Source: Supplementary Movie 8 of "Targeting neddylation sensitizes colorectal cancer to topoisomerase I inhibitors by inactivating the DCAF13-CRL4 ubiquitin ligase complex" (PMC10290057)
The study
The authors work on human colorectal cancer cells and ask how drugs against topoisomerase I (TOP1, a nuclear enzyme that relieves DNA torsional stress) act together with pevonedistat, an inhibitor of the NEDD8-activating enzyme, and whether neddylation and the ubiquitin-proteasome pathway are linked in handling TOP1 on DNA.

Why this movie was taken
It is one of a set of eight single-molecule films, each under a different drug treatment. Here live HCT116 cells carrying TOP1-HaloTag were filmed after 2 h with SN38 (TOP1 inhibitor) plus pevonedistat, TAK243 (ubiquitin-activating enzyme inhibitor) and bortezomib (proteasome inhibitor). The supplement's caption also mentions U2OS, but the paper's text and figure say HCT116. Signal (shown yellow-green) is TOP1-HaloTag, recorded as single-molecule spots by inclined laser illumination on a 100x objective. Single panel; the printed clock runs from 0.00 to 9.98 s over 500 frames, about 0.02 s apart. No scale bar is shown.

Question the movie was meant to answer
How many TOP1 molecules are seen, and how do they move, under this four-drug combination?

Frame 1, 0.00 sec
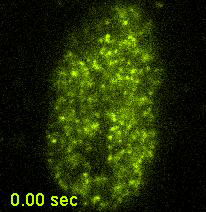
TOP1 fills the nucleus of this HCT116 cell, where it normally relieves the twist that builds up ahead of polymerases. It nicks one DNA strand, holds the cut end through a transient covalent bond, lets the helix rotate, then reseals and leaves. SN38 blocks resealing, so TOP1 stays trapped on DNA as a cleavage complex. Cells usually clear such complexes partly by tagging TOP1 with ubiquitin for the proteasome. Here TAK243 stops ubiquitin activation, bortezomib stops the proteasome and pevonedistat stops NEDD8 activation, so the film probes how much TOP1 remains, and how mobile it is, with all these routes blocked.

After 2 h of treatment, TOP1-HaloTag is plentiful: dozens of spots crowd the nucleus over a diffuse haze, while the surroundings are nearly empty. Compact spots are probably molecules that barely moved during the exposure, as DNA-bound TOP1 would; the haze probably mixes fast-diffusing and out-of-focus molecules, and the brightest patches may be several molecules overlapping. TOP1 is sparse in a few pockets, most clearly in the lower central nucleus. These may be nucleoli, which TOP1 is known to leave under camptothecin-type drugs, but no nucleolar marker confirms it. One frame cannot separate trapped from mobile molecules; persistence over coming frames will.

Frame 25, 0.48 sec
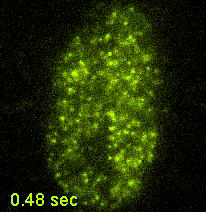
A fraction of TOP1 stays put over this half second, as expected for molecules held on chromatin. The bright molecule, or small group, in the upper left nucleus keeps its place throughout, as do two spots along the left edge and several bordering the TOP1-poor pocket. A freely diffusing nuclear protein of this size would typically move a micrometre or more in that time, so these are probably bound, consistent with SN38-trapped cleavage complexes. Ordinary chromatin binding could look the same over so short a window.

Other TOP1 signals are brief: one bright spot near the right edge shows at about 0.32 s and is gone by 0.40 s, while another becomes prominent below the upper-left group at about 0.40 s and is still there, dimmer, at 0.48 s. Binding and release, movement through the focal plane, or dye blinking could each explain these. The haze also remains, so a mobile pool probably coexists with the bound one. The central pocket stays TOP1-poor, so it reflects nuclear structure rather than chance.

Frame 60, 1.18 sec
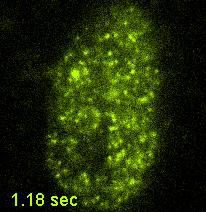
A set of TOP1 molecules has now held position for more than a second, which strengthens the case for a chromatin-bound pool. The spots lining the right border of the TOP1-poor pocket, those along the left nuclear edge and several in the upper nucleus sit almost where they were at 0.48 s. They shift no more than slow chromatin motion would allow. That is consistent with SN38-trapped complexes, although stable noncovalent binding could still look the same.

The upper-left site, bright since the film began, stays fixed and gains roughly a quarter in brightness from about 1.0 s, with its strongest single frame at 1.18 s. That site therefore probably holds several TOP1 molecules, with more arriving, passing over it, coming into focus or recovering from a dark dye state. Elsewhere TOP1 signals still turn over: the spot just below that site has dimmed but remains, and one right of the pocket is bright at 1.06 s but not at 1.18 s. The bound and mobile pools coexist, with no clear loss of TOP1 overall, and the pocket remains depleted.

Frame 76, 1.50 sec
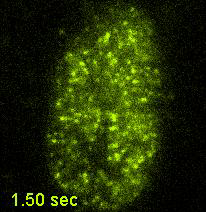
The upper-left TOP1 site starts to lose signal after being bright since the film began, while other TOP1 molecules stay put. Its core flickers between 1.24 and 1.28 s, then the site falls by about a third between about 1.3 and 1.50 s, leaving several dimmer, separate spots in place. The site was probably a few bound molecules with extra signal on top, and it is the extra signal that is going. Dye bleaching, movement out of focus, or release of some TOP1 could explain the decline, so it does not show that trapped complexes were repaired.

By contrast, two neighbouring TOP1 spots at the upper right border of the TOP1-poor pocket hold position throughout, as do spots along the left nuclear edge and one near the right edge. This extends the evidence for stable chromatin binding, probably including SN38-trapped complexes. A row of TOP1 spots along the pocket's upper border sharpens around 1.24-1.28 s and then weakens, so bound-looking signals differ in how long they last.

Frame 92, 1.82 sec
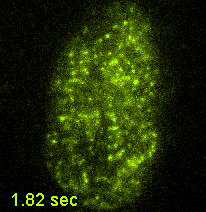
TOP1 keeps exchanging between short-lived and persistent signals, and the bound pool again outlasts the flicker. Spots along the left nuclear edge, the two at the upper right border of the TOP1-poor pocket and an elongated pair low in the nucleus stay in place, although the lower of the two border spots dims by about a quarter near 1.70 s. None shows directed movement. This fits TOP1 held on slowly moving chromatin, probably partly as SN38-trapped complexes.

The spot near the right edge loses about 40% of its brightness in one step at 1.68 s but stays visible at its place, as expected if one of several molecules there left, bleached or moved out of focus. The upper-left site goes on fading and by 1.82 s keeps less than half of its peak. Meanwhile, TOP1 signal becomes blurred and denser in the upper right nucleus from about 1.76 s, and a patch brightens near the lower right edge by 1.82 s. These are probably mobile molecules overlapping with bound ones, rather than new complexes. Total nuclear signal slips by only about 4%.

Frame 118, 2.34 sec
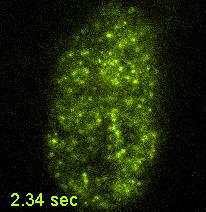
TOP1 becomes more clearly lined up along the right border of the TOP1-poor pocket. The two spots already held there are joined by new fixed spots below them, which switch on within a few frames of each other at about 2.1-2.2 s, forming a chain that remains at 2.34 s. A fainter arc across the pocket's top at 2.16 s is already breaking up by 2.26 s. The chain is probably several molecules bound to chromatin at the edge of a nucleolus or another excluded region. New binding, focus change or dye recovery could each have filled it in, and no spot can be followed moving into place.

The dense upper-right haze thins into discrete spots by 2.16 s, and the lower-right patch has weakened by 1.90 s. The whole nucleus follows, losing about 7% of its signal by 2.34 s, while the average contrast of the fixed spots barely changes. So the mobile or out-of-focus TOP1 dims more than the bound pool, although a small change in illumination or focus could contribute. The elongated pair low in the nucleus, a left-edge spot and one in the upper right nucleus hold position throughout, consistent with SN38-trapped complexes but not proof of them.

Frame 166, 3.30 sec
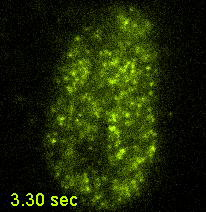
TOP1 stays at most of its sites for this whole second, and the changes that do occur are abrupt steps. The chain along the right border of the TOP1-poor pocket lasts from 2.34 to 3.30 s, and its brightest spot gains nearly half again in one step at about 2.98 s, as if another molecule had joined or recovered there. The spot pair just below the chain and a left-edge spot also hold. Such persistence fits several TOP1 molecules bound to slowly moving chromatin, probably including SN38-trapped complexes.

Other sites step down. In the low elongated pair, the upper spot halves at about 2.84 s while the lower one is unchanged. A compact signal at the lower right of the upper nuclear zone dims by over a third at 2.96 s but remains. A spot near the top, bright since the film began, disappears by 3.30 s. Steps like these are what loss of single molecules from a site would give, by release, bleaching or a focus change. Between them the two TOP1-rich zones in the upper nucleus keep many fixed spots under a shifting haze. TOP1 shows no obvious net loss, and the pocket stays depleted.

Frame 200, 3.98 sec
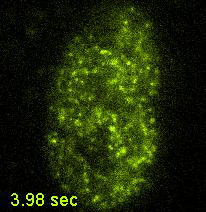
TOP1 at the right border of the TOP1-poor pocket stays bound-looking, and signal has now been present at its brightest spot since the film began. That spot, the pair below it and the left-edge spot hold position and keep nearly the same brightness from 3.30 to 3.98 s. This fits SN38-trapped TOP1 on slowly moving chromatin, without excluding tight noncovalent binding or one molecule replacing another.

New and lost sites appear as single steps. A site at the top centre of the nucleus switches on at about 3.42 s and stays fixed through 3.98 s, so TOP1 there is probably also held on chromatin. At about 3.7 s one upper-right spot that had been there from the start vanishes, while a site close to it brightens. Release, bleaching or focus change could explain the loss, and no molecule is seen moving from one to the other.

The upper-left zone looks thinner by 3.98 s, but its three main spots are as bright as before; it is the haze around them that falls. A mobile or out-of-focus pool moving away would do this, without any loss of bound TOP1.

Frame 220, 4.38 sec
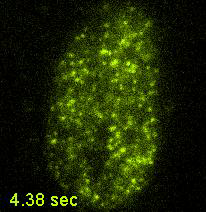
TOP1 keeps reusing the same nuclear sites, and the long-lived bound pool holds. The top-centre site has now stayed fixed for almost a second, since 3.42 s. The bright spot of the chain beside the TOP1-poor pocket, the pair below it and the left-edge spot also keep their places. This is consistent with SN38-trapped complexes on slowly moving chromatin, although tight noncovalent binding remains possible.

The chain itself changes at both ends. Signal at its upper end, present since the film began, drops out within a few frames at about 4.1 s, leaving a dimmer spot just above. TOP1 fills in between the bright spot and the pair by 4.32 s and remains at 4.38 s. A site in the left mid-nucleus also becomes prominent by 4.12 s and stays nearly in place to 4.38 s. New binding, focus change or dye recovery could explain each gain, and release or bleaching the loss. The upper-left zone fills again, mostly because the haze over its steady spots returns, which further argues against reading its thinning at 3.98 s as repair. TOP1 shows no obvious net loss.

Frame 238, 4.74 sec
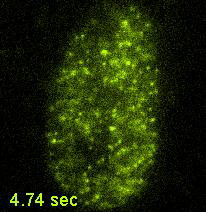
The most durable TOP1 signals now outlast their neighbours, which separates stable sites from the turnover around them. The bright spot beside the TOP1-poor pocket has been occupied since the film began, the left-edge spot likewise, and the top-centre site since 3.42 s. That favours TOP1 held on slowly moving chromatin, probably as SN38-trapped complexes, although each site could hold several molecules in succession.

Their neighbours step down. The brighter spot of the pair below the pocket falls to about 60% at about 4.4 s, the left mid-nuclear site switches off at 4.40 s, and a spot right beside the top-centre site, also present from the start, disappears at about 4.74 s. The chain is strong at 4.50 s but breaks into faint, separate spots by 4.62 s. A brief signal shows near the lost left mid-nuclear site at 4.62 s, which could be a passing molecule or rebinding nearby. Release, bleaching and focus change all remain possible for the losses. Lower-right TOP1 also becomes hazier, probably from mobile molecules, with no clear overall loss.

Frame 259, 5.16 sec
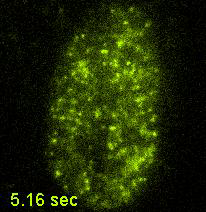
The long-lived TOP1 pool persists through another 0.4 s, while signal around it comes and goes. The bright spot beside the TOP1-poor pocket, occupied since the film began, is present throughout. The left-edge spot and the compact one at the top centre also stay put, as expected for TOP1 on slowly moving chromatin, probably including SN38-trapped complexes.

In the upper right nucleus, a site that had been dark almost continuously since about 3.7 s switches back on in one step at about 5.08 s. Rebinding at favoured chromatin, dye recovery or focus change could explain this return. Below the pocket's bright spot, TOP1 signal rebuilds the chain by 5.08-5.16 s. The upper-left zone thickens into a dense patch by 5.16 s, with its main spots still in their places beneath, and TOP1 along the lower right edge concentrates from about 5.08 s; both gains are spread out and may be mobile molecules over bound ones. Likewise, a patch above and right of the pocket brightens at 4.96 s and disperses by 5.02 s. The pocket stays depleted, with no obvious overall TOP1 loss.

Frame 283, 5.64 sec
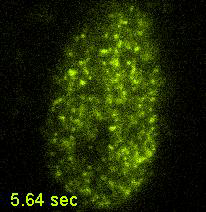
TOP1 keeps a set of bound sites through this half second while new ones switch on in the upper nucleus. The bright spot beside the TOP1-poor pocket, occupied since the film began, and the compact top-centre spot stay fixed, as does another to its lower right. This persistence fits SN38-trapped TOP1 on slow chromatin, though successive tight binding at one site could look the same.

In the upper-left zone, the dense patch breaks into separate spots by 5.24 s. A spot at its lower edge strengthens from about 5.26 s, more than doubling, and stays in place to 5.64 s. High in the upper right nucleus another site brightens in one step at about 5.58 s, while an older spot lower down there brightens at about 5.2 s and then settles back. The gains may be newly bound molecules, or dyes recovering or coming into focus.

Losses also come as steps: the lower spot of the old low pair halves at about 5.44 s. The left-edge spot is at about half brightness in the last frame, 5.64 s, after being steady until then, so one frame cannot separate a blink from a loss. The chain beside the pocket weakens again. TOP1 remains dense at the lower right edge, with no clear overall loss.

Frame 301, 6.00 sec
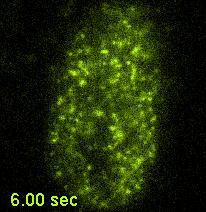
TOP1 stays locked at its most durable sites while signal rebuilds next to one of them. The left-edge spot is back at full brightness in the very next frame, 5.66 s, in the same place, so its dip was a blink or a momentary focus or noise effect and not release. The bright spot beside the TOP1-poor pocket, occupied since the film began, the compact top-centre spot and the one at the lower edge of the upper-left zone also keep their places. This favours TOP1 held on slow chromatin, probably including SN38-trapped complexes, though replacement of one bound molecule by another cannot be excluded.

Just below the pocket's bright spot, TOP1 fills in by about 5.88 s and forms a dense cluster by 6.00 s, restoring the chain that had weakened. Rebinding at favoured chromatin, focus change or dye recovery could explain this. Further down, what was left of the pair below the pocket loses its brighter spot at about 5.70 s, and an older upper-right spot drops out at about the same time. In the upper right nucleus, TOP1 holds a short line of signal, most distinct from 5.76 s, probably several neighbouring bound molecules. By contrast, an upper-central patch peaks at 5.70 s and then splits into dimmer spots.

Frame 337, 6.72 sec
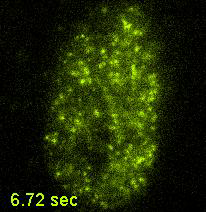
TOP1 stays bound-looking at several sites in the upper nucleus, while its longest-lived bright site beside the TOP1-poor pocket steps down. The short line in the upper right nucleus persists throughout, and signal at its core has now lasted over 1.6 s. The spot at the lower edge of the upper-left zone has held for over 1.3 s. Both fit TOP1 on slow chromatin, probably including SN38-trapped complexes. A second spot switches on beside the latter at about 6.38 s and has lost about half its brightness by 6.72 s, probably a neighbouring molecule binding, refocusing or recovering its dye.

Beside the pocket, the cluster weakens by 6.24 s and is bright again at 6.48-6.60 s. Then its bright spot, occupied since the film began, falls to about half within a few frames at about 6.62 s, and only faint spots remain by 6.72 s. A drop that abrupt fits loss of one or more molecules from a shared site, by release, bleaching or focus change; it does not show repair. At the top of the nucleus, TOP1 gathers by 6.24 s and stays concentrated, possibly as several bound molecules.

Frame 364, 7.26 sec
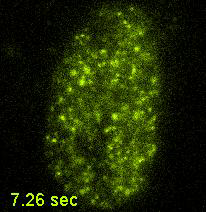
TOP1 remains bound-looking at its most durable upper-nuclear sites, while a new fixed site appears at the TOP1-poor pocket. The short line in the upper right nucleus persists, though thinner by the end. The spot at the lower edge of the upper-left zone is dim at 6.80-6.90 s, then brightens from about 6.95 s in the same place, and a left mid-nuclear spot also stays put, as it has since the film began. This fits TOP1 held on slow chromatin, probably including SN38-trapped complexes, with blinking, focus or a second molecule at the site explaining the dip.

Beside the pocket, the spot that stepped down at 6.62 s does not regain its brightness. The compact bright spot there at 7.26 s is its upper neighbour, another site occupied from the start, which brightens from about 7.1 s. Just inside the pocket's upper right border a new spot appears at about 6.95 s and stays fixed to 7.26 s, so TOP1 may be binding at the edge of the depleted region. A neighbouring spot above the pocket, brighter since about 6.5 s, dims back at about 7.08-7.14 s without vanishing. An upper-central patch flares at 6.80 s and is weaker by 6.90 s, probably mobile molecules overlapping bound ones. The gathering at the top of the nucleus thins to separate spots, with no clear overall TOP1 loss.

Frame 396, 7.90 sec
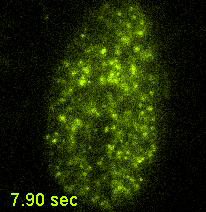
TOP1 keeps its longest-lived upper-nuclear sites, while nearby signal gathers and disperses within tenths of a second. The spot at the lower edge of the upper-left zone has now stayed in one place for about 2.5 s, and the line in the upper right nucleus for over 2 s. A left-edge spot and a left mid-nuclear spot also hold. This fits TOP1 on slow chromatin, probably including SN38-trapped complexes, though successive molecules could occupy one site.

Near the top of the nucleus, a spot present since the film began vanishes in one step at about 7.38 s; release, bleaching or focus change could explain it. Beside the TOP1-poor pocket, the upper spot peaks at about 7.3 s and settles back, while the newer spot just inside the border stays fixed and bright through 7.90 s. Nearly a second in place favours a molecule bound there over one drifting past. In the upper central nucleus, TOP1 is scattered at 7.80 s but forms a dense cluster by 7.90 s. That is probably mobile molecules overlapping bound ones, or dyes recovering; only persistence would support new binding. A band near the top, dense at 7.58-7.68 s, breaks into spots.

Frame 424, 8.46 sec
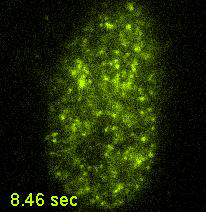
TOP1 stays at its most durable sites while last interval's dense gathering comes apart. The spot at the lower edge of the upper-left zone has been in place for about 3 s; TOP1 around it thickens into a patch by 8.36-8.46 s. Left-edge and left mid-nuclear spots also hold, and a second spot switches on beside the left-edge one at about 8.12 s. This fits TOP1 held on slow chromatin, probably including SN38-trapped complexes, with neighbouring molecules binding, refocusing or recovering their dyes.

The upper-central cluster loosens after about 8.1 s, as overlapping mobile molecules would, but it leaves one spot that switched on at about 7.90 s and is still fixed at 8.46 s, so part of it may be new binding. The top-centre site, bright since 3.42 s, loses about half its signal at about 8.0 s. At the lower edge of the upper-central region, TOP1 builds up and is bright by 8.38 s. Beside the TOP1-poor pocket, the upper spot persists as TOP1 forms a short-lived arc around the border at 8.28-8.36 s. TOP1 near the lower right edge spreads into a band by 8.28 s, brightens at 8.36 s, then shrinks to a smaller patch. TOP1 shows no clear overall loss.

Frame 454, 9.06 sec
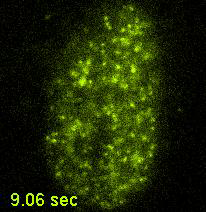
TOP1 gains a new bound-looking site high in the nucleus while several old sites are lost. Signal that was only faint at 8.46 s becomes a distinct spot there by 8.56 s and keeps its place to 9.06 s, where a second spot beside it makes it look broader. Half a second without obvious displacement favours a molecule on chromatin over one drifting past, but a dye recovering or a focus change could also reveal an already trapped molecule.

The spot at the lower edge of the upper-left zone has now stayed in place for over 3.5 s, even as the patch around it loosens into separate spots. The upper-right line persists as a more compact signal, and left-edge spots also stay, consistent with SN38-trapped TOP1. Others drop out in single steps: the spot below the upper-left group, visible since about 0.2 s, at 8.58 s; an upper-central spot at about 8.8 s; and the spot just inside the pocket's border at about 8.86 s, after almost 2 s. Release, bleaching or focus change could explain each. At the lower edge of the upper-central region, TOP1 stays bright to about 8.7 s, then dims without moving. The lower-right patch remains, TOP1 shows no clear overall loss, and the pocket stays depleted.

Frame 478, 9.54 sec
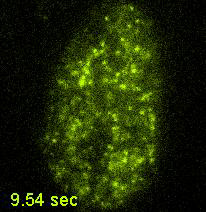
TOP1 keeps its oldest sites, and the site gained high in the nucleus half a second ago also lasts. That signal narrows at about 9.36 s because the second spot beside it switches off after about 0.35 s, while the first stays fixed at much the same brightness to 9.54 s, now about 1 s in all. Release, bleaching or focus change could each end the shorter one; the longer one behaves like TOP1 held on chromatin. The spot at the lower edge of the upper-left zone has been in place for about 4 s. The compact upper-right signal, the lower upper-central spot and one left-edge spot also hold, probably including SN38-trapped complexes.

The left mid-nuclear spot, visible since the film began, falls to less than half in one step at about 9.5 s, so even sites that last more than nine seconds can lose signal abruptly. In the upper-left zone, TOP1 spots merge into a line by 9.30-9.38 s, and a chain reaching toward the upper centre emerges by 9.46-9.54 s. No molecule can be followed moving along it, so separate molecules probably became visible side by side. Lower-right TOP1 repeatedly rearranges and ends as a broader patch. TOP1 shows no clear overall loss, and the pocket stays depleted.

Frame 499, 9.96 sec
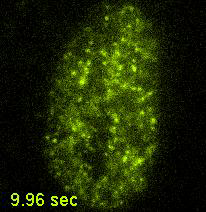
TOP1 ends the film as it began, with a bound-looking pool amid rapid turnover. The spot at the lower edge of the upper-left zone has been in place for about 4.5 s. A left-edge spot and the signal beside the TOP1-poor pocket also hold, while the compact upper-right signal varies in brightness around one place. This fits TOP1 on slow chromatin, probably including SN38-trapped complexes.

The chain reaching toward the upper centre is already broken by 9.60 s, supporting a chance line-up of separate molecules. The lower upper-central spot is bright through 9.90 s, apart from a brief dip, then loses much of its contrast from 9.92 s as haze thickens above it; release, bleaching, blinking or focus change could explain that drop. Lower-right TOP1 tightens into compact spots.

Over the whole film total nuclear signal has fallen by only about 12%, most of it before 2.4 s, and occupied sites by about 15-20%. Losses at individual sites have been nearly matched by gains elsewhere. Bleaching alone could account for so small a decline, and it cannot establish blocked degradation: that requires comparing tracked molecules across the other treatments.

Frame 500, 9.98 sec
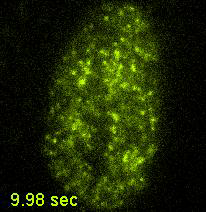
TOP1 shows no resolvable change in abundance or arrangement over this last 0.02 s, and that short step is itself informative. A freely diffusing nuclear protein of this size could typically move several tenths of a micrometre between these frames. Yet the spot at the lower edge of the upper-left zone, the compact upper-right signal, the brighter left-edge spot, the signal beside the TOP1-poor pocket and the two lower-right spots all reappear in place. Two frames alone cannot show stable binding, but for the sites already followed for seconds this fits TOP1 on slow chromatin, probably including SN38-trapped complexes.

The haze in the upper central nucleus redistributes, as a mobile or out-of-focus pool would, while small brightness changes there and at the right edge are no larger than ordinary flicker. The pocket stays depleted. The film thus supports coexisting bound-looking and mobile TOP1, but cannot by itself separate the effects of the four drugs.

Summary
TOP1 relieves DNA twist by nicking a strand, letting it rotate and resealing it. SN38 is known to block resealing and trap TOP1 on DNA. Here pevonedistat, TAK243 and bortezomib also block NEDD8 activation, ubiquitin activation and the proteasome, the main tagging and degradation routes for trapped TOP1.

Throughout the 10 s film TOP1 fills the nucleus as spots over haze. Total signal falls by only about 12%, mostly in the haze around 2 s. Many sites behave as if chromatin-bound: of about 92 occupied at the start, 21 never go dark. The left-edge spot keeps its place for all 10 s, with one half-bright frame at 5.64 s. The bright spot beside the TOP1-poor pocket is occupied from the start and halves at 6.62 s; one in the upper-left zone lasts from about 5.3 s to the end. Other sites switch on or off in steps: the top-centre site appears at 3.42 s and halves at about 8.0 s, and a top spot present from the start vanishes at about 7.38 s. Brief patches that gather and disperse within tenths of a second lie over these fixed sites. The pocket stays at about half the nuclear average.

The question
The movie answers it partly. On number, TOP1 is abundant: roughly 80-100 sites are occupied at once. This is a lower bound, because spots overlap and only labelled, in-focus molecules show. On movement, most bright TOP1 is immobile for a second or more. The spot pattern keeps about 72% of its similarity after 1 s, against about 14% in the study's untreated (DMSO) film, and fixed sites show no directed travel. A mobile pool remains in the haze and passing patches. In earlier work on U2OS cells a large fraction of untreated TOP1 was highly dynamic [PMC8373905], so the immobility here fits SN38 trapping.

The film does not show that the other three drugs change mobility. The films with SN38 alone, with pevonedistat, with bortezomib, or with both keep about 63-78%, which brackets this one. Each is a single cell, those films fade more, and display settings may differ, so neither TOP1 number nor blocked degradation can be read from the comparison. That needs tracking and counting in many cells.

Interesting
First, sites gain and lose TOP1 signal in abrupt steps, about as many up as down, and one upper-right site is almost continuously dark from about 3.7 to 5.1 s before lighting again. The steps are clear; whether they are release and rebinding, or dyes bleaching and recovering, is not. Filming with longer gaps between exposures would separate these, since bleaching follows light dose and release follows time.

Second, the TOP1-poor pocket persists, with a chain of TOP1 often along its right border and one spot fixed just inside it from about 6.95 to 8.86 s. It may be a nucleolus that TOP1 has left, with bound TOP1 in chromatin around it. The depletion is clear, but its identity is a guess. A nucleolar marker, filmed before and after SN38, would test it.

Third, the upper-left TOP1-rich zone seems to thin and refill, notably at 3.98 s, yet its main spots stay in place and it is mostly the haze that changes. A mobile pool may visit open chromatin that also holds trapped TOP1. Confidence is low, since nuclear thickness, focus or illumination could contribute. Density maps normalised to labelled histone, and repeated with transcription blocked, would test this.

